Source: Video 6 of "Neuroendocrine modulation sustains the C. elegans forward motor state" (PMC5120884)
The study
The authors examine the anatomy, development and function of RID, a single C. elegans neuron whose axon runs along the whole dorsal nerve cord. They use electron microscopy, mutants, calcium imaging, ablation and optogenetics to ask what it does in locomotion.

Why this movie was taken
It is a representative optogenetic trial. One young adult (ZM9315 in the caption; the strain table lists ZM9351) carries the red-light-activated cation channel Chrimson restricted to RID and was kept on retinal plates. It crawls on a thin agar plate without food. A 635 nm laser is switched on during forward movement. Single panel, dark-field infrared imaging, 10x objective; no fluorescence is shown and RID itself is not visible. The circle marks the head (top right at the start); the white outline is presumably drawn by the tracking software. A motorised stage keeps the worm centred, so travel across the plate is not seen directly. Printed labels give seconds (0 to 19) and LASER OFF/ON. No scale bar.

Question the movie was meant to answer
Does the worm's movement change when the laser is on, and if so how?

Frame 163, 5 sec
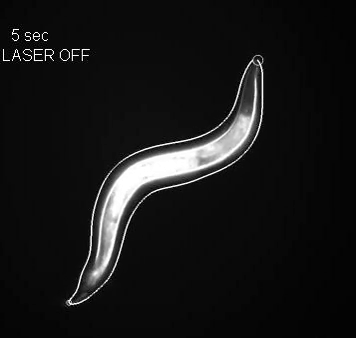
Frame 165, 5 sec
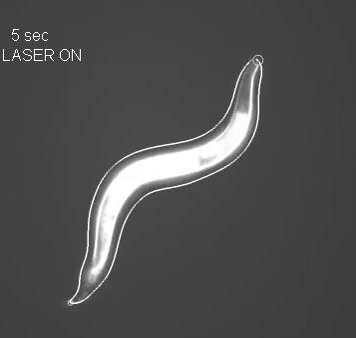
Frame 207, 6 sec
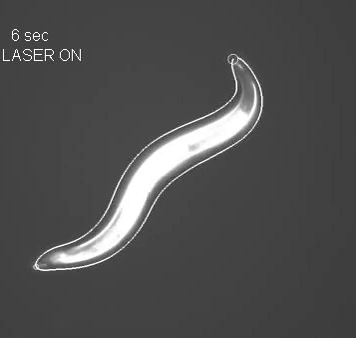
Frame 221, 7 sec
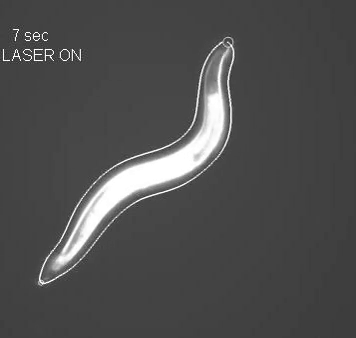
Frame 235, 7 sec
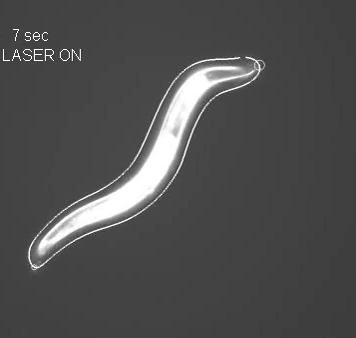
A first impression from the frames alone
The rhythm quickens within the first cycle after RID is driven, quickly for a neuron thought to act through peptides. Seen: the kymograph shows wide, widely spaced undulations before the laser. The cycle spanning the first 1.7-1.8 s after onset is already shorter, and the next ones settle near 1.4-1.6 s, against 2.0-2.4 s before. The first ventral head swing lasts about 0.8 s, against 1.0-1.2 s. Established: dense-core vesicle peptides usually act over seconds, whereas channels open in milliseconds. Inference: either RID peptides reach the forward circuit within about a second, or a faster signal (small transmitter, electrical coupling) starts the change. The intermediate first cycle would also fit a brief rise to a plateau. One worm, two baseline cycles and no no-retinal control leave light or chance open.

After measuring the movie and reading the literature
Worm's crawling rhythm quickens soon after laser onset
In the one trial shown, the worm's body waves speed up within about half a second of the laser that drives the nerve cell RID, a rise that the paper's own graph of many animals already shows; why it is so fast was not tested.

The tests that would settle cause, no-retinal worms, unc-31 or gap-junction mutants and short pulses, cannot be run on these files, and the one other laser movie does not repeat the effect. Within that limit the observation is real.

RID is a single neuron packed with dense-core vesicles that helps keep a worm crawling forward. In 1 of 1 clear forward onset, waves repeat every 1.9-2.5 s before the laser and mostly every 1.3-1.6 s afterwards; a cycle begun at onset already takes 1.63 s. The phase curve bends 0.1-0.2 s after onset, with -0.1 to +0.5 s nearly as good. Wave speed steps from 0.24 to 0.35 body lengths/s in front, middle and rear together, the largest step in the movie, and then climbs more slowly.

Several measurements go against a strong reading. The worm had been slowing for two seconds. Brief baseline peaks reach the first stimulated values. Undriven worms change speed too: the largest 1.5-s ratio is 1.51 in the flp-14 movie, above the 1.46 here, though only 1.24 in wild type. In Video 7, which I read as laser onset during a reversal with the circle on the tail, the wave did not quicken, and forward movement after the turn was 0.24 against 0.22 before. If the circle is the head, that is a failed repeat.

The source paper carries the case further than the movie. The Figure 7 supplement aligns many animals to onset: the wild-type and npr-4 npr-11 means rise within about half a second, flp-14 rises less and more slowly, and unc-39 shows a brief bump but no lasting rise. The text reports the velocity increase and cites this movie but, in the passages read, not its latency; the authors feared delayed vesicle release and used long stimuli. Figure 8B-D was read only through caption and text.

That peptides are too slow is a weak premise. Randi and colleagues drove RID itself, saw unc-31-dependent responses, and reported dense-core-vesicle-dependent signalling in under a second. RIS is the counter-example: its fast part needs GABA. Fast vesicle output with more than FLP-14 is my preferred account, but it is inferred. What is seen is a fast, sustained speed-up in one worm that agrees with a published average; cause and carrier remain untested here. Little is new.

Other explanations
1. Chance change or rebound from a slow moment, about 15-20% as sole cause. For: slowing before onset; undriven forward movement gives 1.5-s speed ratios up to 1.24 (N2), 1.39 (unc-39) and 1.51 (flp-14), the last above the 1.46 here. Against: rate stays raised for 14 s, and the many-animal wild-type mean steps at onset.
2. Red light or heat, about 10%. For: no no-retinal RID control in the passages read; brief unc-39 bump. Against: no lasting unc-39 rise; no wave quickening in Video 7; no red-light effect without retinal in AVK::Chrimson worms of another lab.
3. Small transmitter or electrical coupling from RID, about 15%. For: RIS needs GABA for slowing within 1 s. Against: RID vesicles are near-exclusively dense-core; snf-11 mutants showed no forward/reversal change.
4. Tracking, brightness or frame-rate artefact, below 3%: uniform clock, change present at every body region.

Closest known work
Nearest: PMC5120884 (source, opened): same experiment, effect plotted at onset in many animals. Left as new: only that the latency, about 0-0.5 s in one trial, is put in words.
PMC10632145 (Randi 2023, opened passages): same neuron driven by light; unc-31-dependent responses in URX, ADL, AWB; dense-core-vesicle-dependent signalling in under a second. Differs: calcium in immobilised worms, no locomotion.
PMC11532408 (AVK/NLP-10, opened passages): Chrimson-driven peptide neuron speeds locomotion, no effect without retinal. Differs: neuron and peptide.
PMC6736843 (RIS, opened passages): stop within seconds, fast part needs GABA. Differs: opposite sign.
PMC6892467 (RID and serotonin, opened passages): RID calcium and velocity; no driving of RID in the passages read.
PMC11488851 (transmitter atlas): text search for 'RID ' gave no match, so it settles nothing.

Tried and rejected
Intermediate first cycle as proof of a gradual rise: weakened, not excluded (cycle begun at onset 1.63 s, then 1.60 and 1.57 s; first region intervals 1.5-1.8 s). Head-to-tail spread: front, middle and rear rise together within resolution. Larger bends: bend range falls in four of five regions and rises only in the tail.
Video 7: the tracked circle seems to mark the tail, since the dark pharynx-like wedge is at the other end; only then is the worm reversing at laser onset, as the caption says. Wave speed 0.40 before, 0.26-0.41 in the next 2.5 s; later forward waves 0.24 against 0.22 before. If the circle is the head, the laser came on in a forward run that did not quicken.
Frame rates of Videos 3-5 were assumed; Video 4 tracking fails late, so only continuous forward stretches were used.

